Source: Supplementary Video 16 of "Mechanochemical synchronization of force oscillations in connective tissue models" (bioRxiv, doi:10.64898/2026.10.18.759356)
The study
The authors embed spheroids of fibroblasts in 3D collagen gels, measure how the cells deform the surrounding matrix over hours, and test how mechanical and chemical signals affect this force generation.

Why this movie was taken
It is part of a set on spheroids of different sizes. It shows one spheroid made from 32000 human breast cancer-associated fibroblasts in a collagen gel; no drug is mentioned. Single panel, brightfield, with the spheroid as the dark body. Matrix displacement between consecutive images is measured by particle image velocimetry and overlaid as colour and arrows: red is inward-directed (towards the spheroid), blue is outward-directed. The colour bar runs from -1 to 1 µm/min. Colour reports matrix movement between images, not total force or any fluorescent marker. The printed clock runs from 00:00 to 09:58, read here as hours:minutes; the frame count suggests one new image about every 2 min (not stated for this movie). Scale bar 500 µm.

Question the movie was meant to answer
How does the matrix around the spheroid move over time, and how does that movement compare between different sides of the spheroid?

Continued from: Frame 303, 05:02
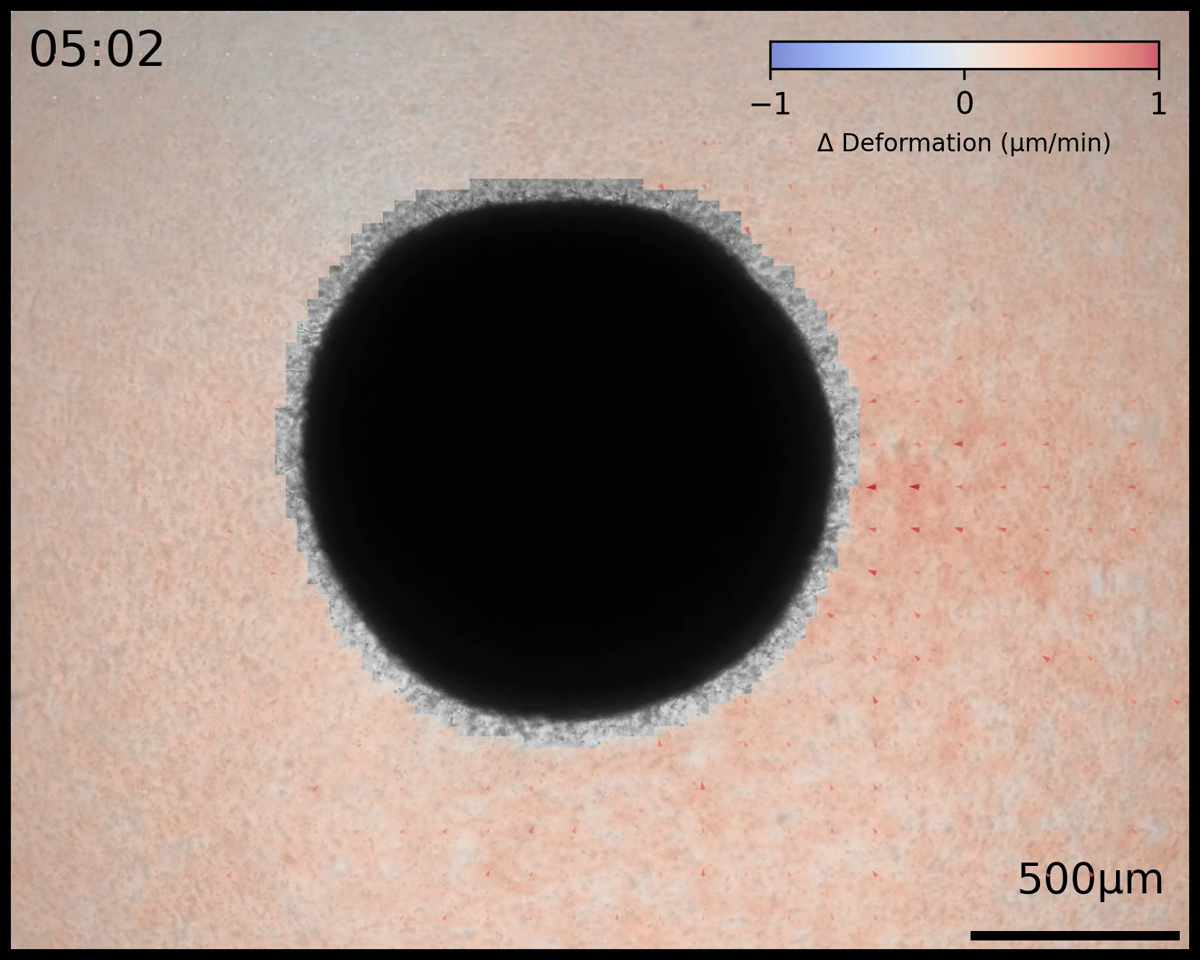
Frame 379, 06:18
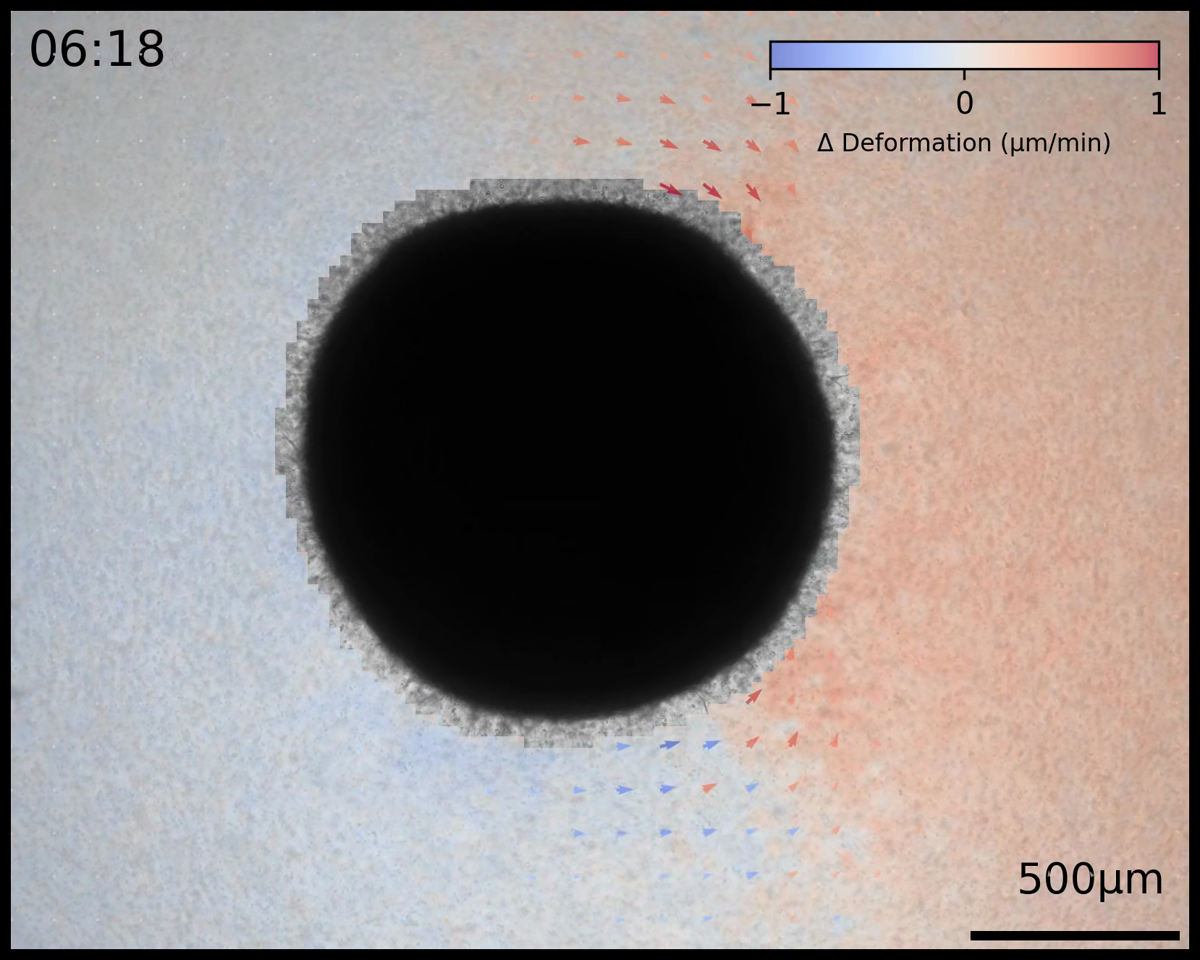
The fibroblasts keep pulsing, and the interval between waves shortens from about 15 to about 10-12 minutes. Waves start at 05:07, 05:21, 05:37, 05:51, 06:04 and 06:14. Those of the first hour begin between the left flank and the upper pole and close at the right or lower right; the last two begin on the left and close on the right. Each takes 4-6 minutes to go half round.

Single moments show different stages of this cycle. At 05:27 the right gel moves outward just after a wave has closed there, at 05:40 the lower right converges as one is closing, and at 05:53 the upper left has relaxed at the start of the next. At 06:05 both poles draw in as the two arms pass them. By 06:18 the right converges while the left moves outward, with collagen near the poles sliding rightward.

Every sector takes part in most waves, so outward gel motion on one side is a phase of the cycle rather than lost grip. Shared inflow still fills the gaps, as at 05:15, but the gaps are shrinking. The spheroid outline is unchanged; the rim looks coarser, with no invading strands resolved.

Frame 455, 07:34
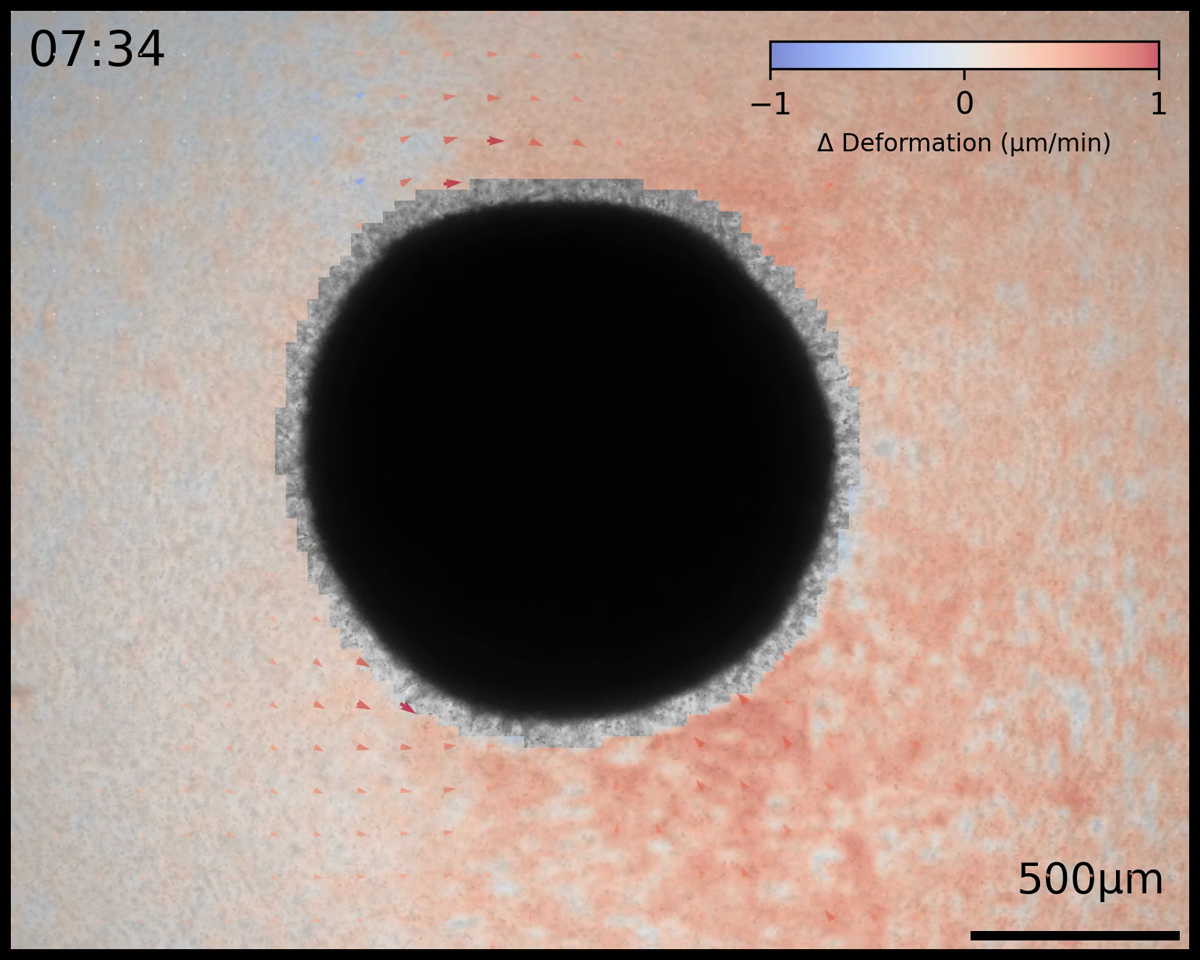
The fibroblasts settle into a regular rhythm, with a contraction wave about every 11 minutes. The 06:18 wave closes on the right flank by 06:21. New ones leave the left flank at about 06:26, 06:38, 06:49, 07:00, 07:11, 07:21 and 07:32, each passing over both poles to the right in 4-5 minutes, close to 0.4 mm per minute.

The quiet or outward right gel at 06:43, the inflow on the left at 06:56, and the convergence near 0.6-0.7 µm/min at the left and lower left at 07:21 belong to three different waves. By 07:34 the left has just relaxed, the right and lower right lead, and collagen slides rightward past the upper and lower-left rim.

Such a steady interval and start suggest that one left-flank region recovers soonest and sets the pace, perhaps with a refractory time limiting how often the rim can respond. Contraction relayed between cells explains this better than fibres slipping by chance. Other spheroids in the companion movie keep slower rhythms of their own, which speaks against an outside beat. The outline is unchanged, with no resolvable invasion.

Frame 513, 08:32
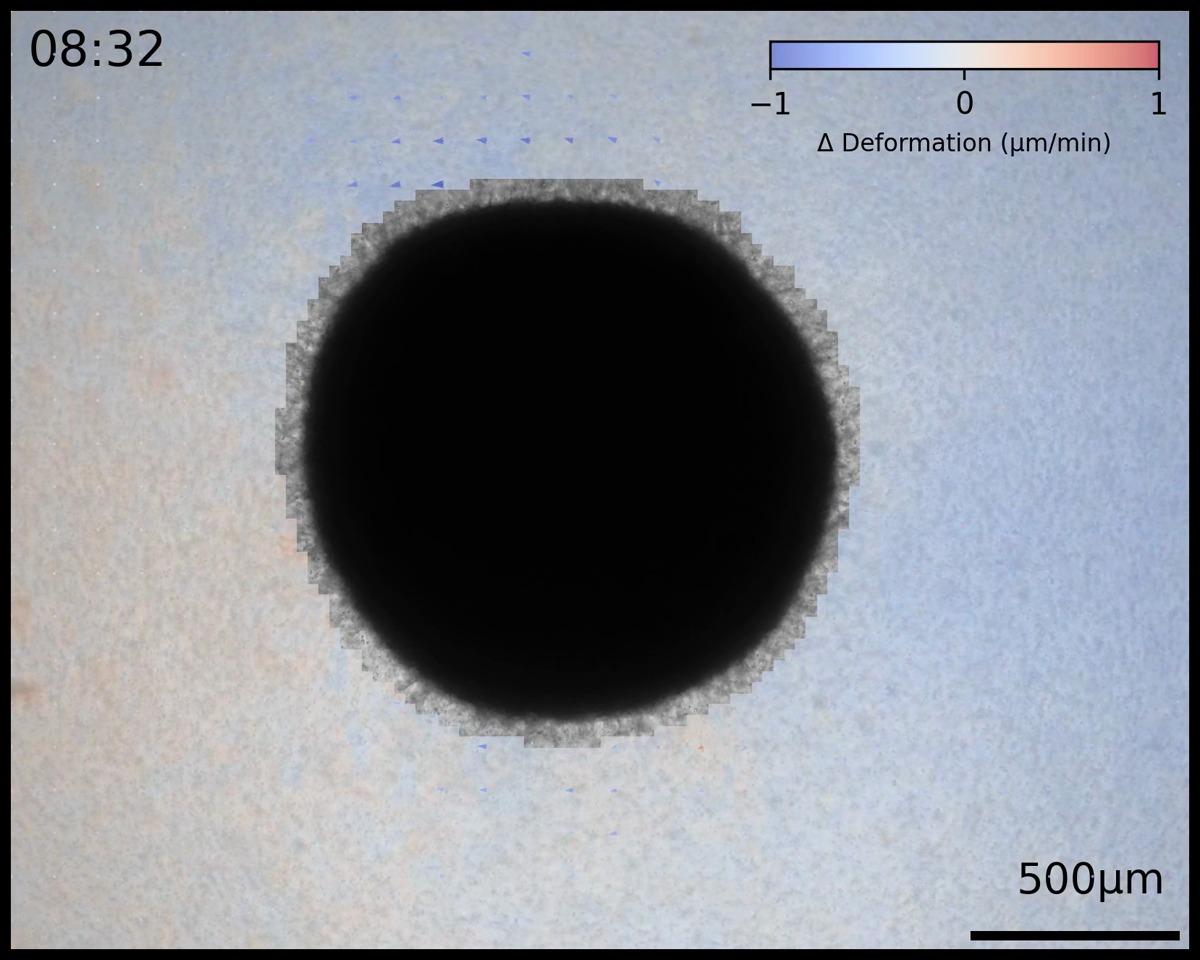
The fibroblasts continue to pulse every 10-13 minutes, and 08:32 catches the moment when nearly the whole rim has eased its pull. After the 07:34 wave closes, others leave the left side at about 07:43, 07:53, 08:06, 08:16 and 08:27. The sliding collagen at 07:44 belongs to a new wave, not to a stalled one, and the inflow at 07:53, 08:03 and 08:13 comes before or between later ones.

By 08:22 one wave has just closed on the right, so that gel moves outward. The next is contracting on the right at 08:29-08:30, and by 08:32 the right, upper and much of the lower gel creep outward at 0.1-0.2 µm/min while the left is already turning inward. By now relaxation spreads nearly as fast as recovery begins, so for a minute or so most sectors are relaxed together. Sideways drift cannot do that, and the recovery already starting on the left makes lasting loss of contractility unlikely.

Pole collagen slides leftward toward the recovering side. The outline is unchanged, with no resolvable invasion.

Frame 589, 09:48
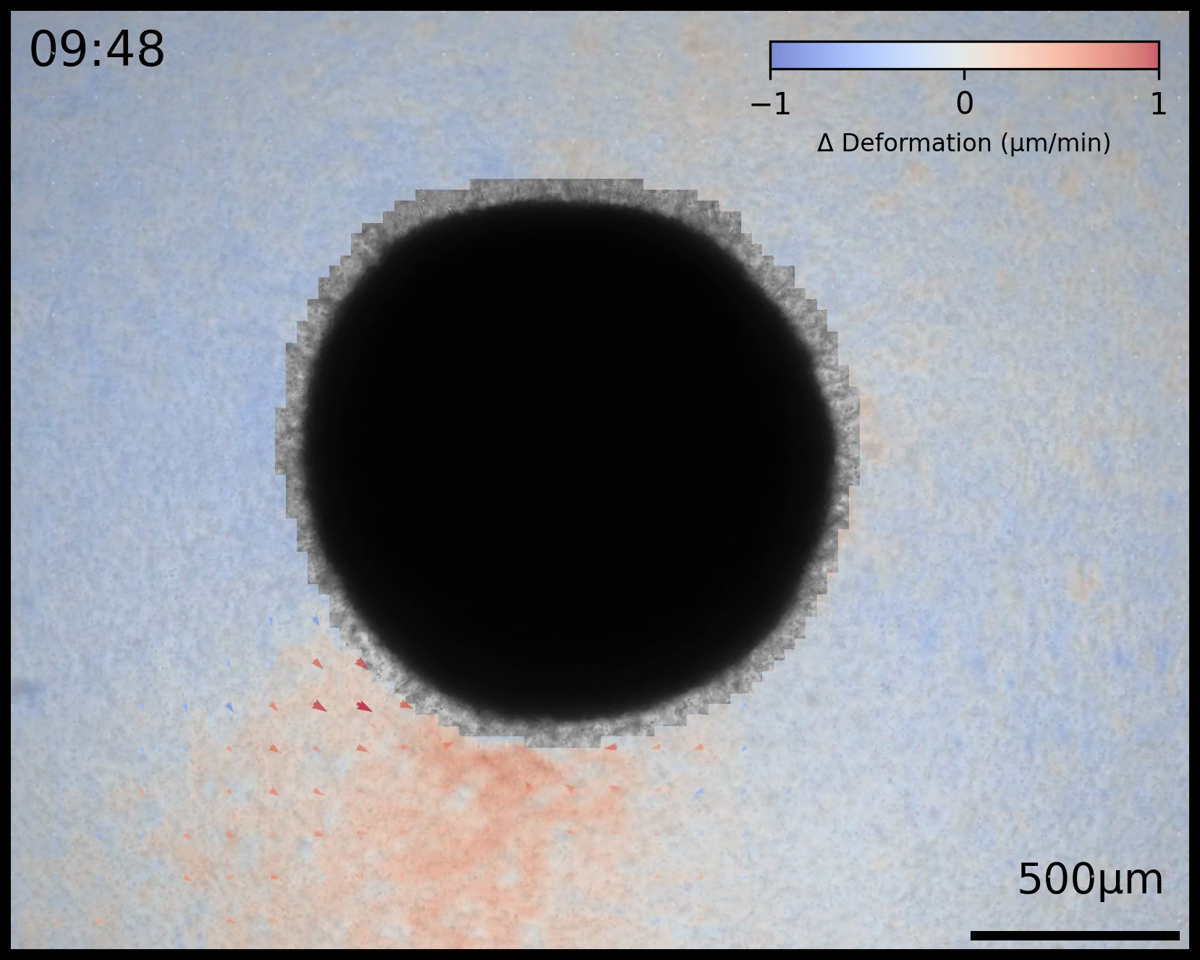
The fibroblasts still pulse about every 9-13 minutes, but the waves become weaker and their starting place shifts from the left flank back to the upper pole. Waves begin at about 08:38 and 08:51 on the left, then at 08:58, 09:09, 09:21, 09:31 and 09:44 near the upper pole. The later ones close at the lower pole in 3-7 minutes, and several are less regular than those of the previous hours.

At 09:23 and 09:35 two different waves are under way: upper gel is relaxed and moving outward while lower gel is drawn in, with collagen at 09:23 sliding down both lateral rims. By 09:48 a third narrows onto the lower pole and lower-left side, with the left, upper and right gel creeping outward behind it.

Between waves the inflow recovers on most sides (08:57, 09:10) but is modest, at most about 0.5 µm/min. Averaged over the cycle, collagen near the rim now moves inward at about 0.15 µm/min, against nearly 0.5 in the first 80 minutes. The cells are probably pulling against gel that is already strained and compacted, so this need not mean less force. The outline is essentially unchanged, with no resolvable invasion.

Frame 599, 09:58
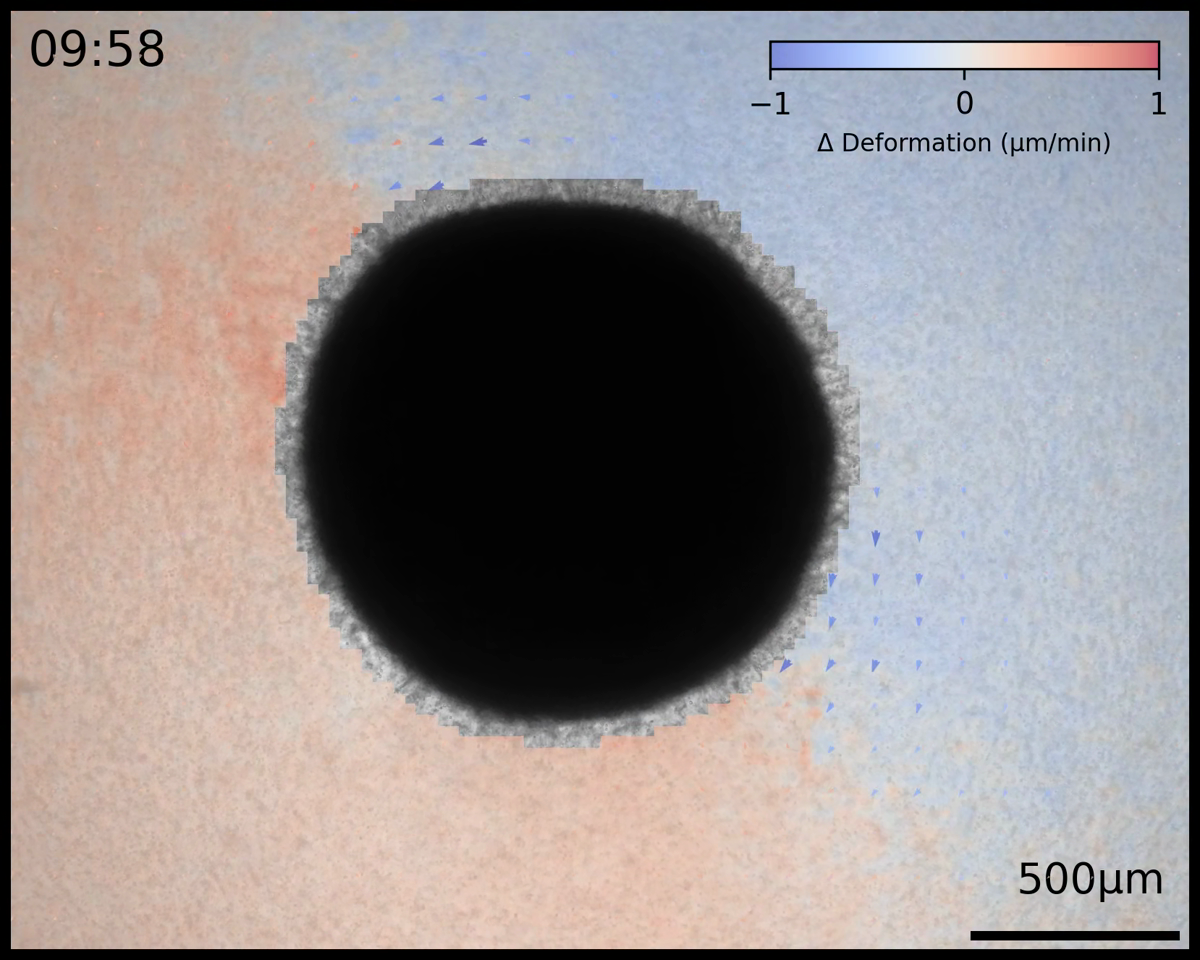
The fibroblasts complete one wave and begin the next within ten minutes. At 09:50 gel below the spheroid, where the last wave closed, reverses outward while the upper gel, which relaxed first, is pulled in again. By 09:52-09:53 inflow covers most flanks, and at 09:55 it peaks at the right and upper rim, about 0.4 µm/min.

A new wave then starts at the upper right. By 09:58 that gel moves outward while the left and lower gel converges at 0.2-0.3 µm/min, with collagen sliding leftward past the upper pole and downward along the lower-right flank, toward the sectors still contracting. It has the same two-armed form as earlier waves.

After ten hours the rim cells therefore still contract and relax in sequence, and no flank has gained a lasting lead. Near the rim collagen has moved inward by an estimated 140-160 µm in total, similarly on all sides, without a clear change of outline or resolvable invasion. What relays the wave, stretch through the gel or cell junctions, calcium or another signal, remains unseen.

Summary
A compact aggregate of cancer-associated fibroblasts, 1.2 mm across, pulls on the collagen around it for ten hours. It is described as 32,000 cells, but the same recording is labelled 64,000 in a companion movie. From other work, rim cells grip fibres through integrins and pull by actomyosin contraction. Collagen moved inward on every flank from the first measured interval, so the cells were probably already attached and contracting. On this steady pull ride about 36 contraction waves. In each, fast inflow starts at one part of the rim, usually travels both ways round it at about 0.2-0.5 mm per minute, and closes on the opposite side; still or outward-moving gel follows, then shared inflow returns. The first waves (00:21, 01:03, 01:39) are about 40 minutes apart; intervals shorten to 17-20 minutes by about 04:00 and to about 11 minutes from 06:04 on. Relaxation first only slows the inflow; from 01:40 on it usually reverses it. Average inward movement falls from nearly 0.5 to about 0.15 µm/min, probably as the collagen is strained and compacted. The outline hardly changes and no invading strands are resolved.

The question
The matrix moves toward the spheroid on all sides, but in pulses. The sides differ strongly at single moments, because a wave has passed some sectors and not others: the left moves out while the right converges at 06:18, and the upper right moves out while the left converges at 09:58. Summed over ten hours the difference nearly vanishes: the mapped inflow near the rim adds up to about 140-162 µm on every side, slightly more above, and dark marks in the gel follow similar inward paths. The starting side changes, from the left and upper left, to the lower right and lower left, to the upper pole (03:43-04:50), the left (06:04-08:51) and the upper pole again. The movie does not give force.

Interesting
First, the waves probably arise in the cells. Spheroids of other sizes on the same clock pulse at unrelated times, which argues against an outside jolt, and inflow on opposite sides argues against drift. Other spheroids, from primary luminal B breast cancer cells, also twitch, but there the movement was radially symmetric (PMC7192581); here it travels. I am confident of the pattern, less so of its carrier: stretch-triggered contraction (PMC12395394) or calcium could do it. Calcium imaging, blocking of gap junctions, ROCK inhibition and a local pull on the gel would separate these.

Second, the rhythm speeds up as the collagen is drawn in. Stiffer surroundings also make calcium oscillations of myofibroblasts more frequent (PMC3653915), but time in culture changes together with strain here. Gels of different stiffness, with pulses counted at equal strain, would test this.

Third, over 100 µm of gel inflow reaches a rim whose radius stays within about 1%, so collagen must be compacted at the rim, taken up among the cells, or moved out of the focal plane. Fine dark lines there from 01:22 could be aligned fibres or short cell processes; the rim also blurs later, so focus may have changed. Collagen reflection and actin imaging in depth would tell.

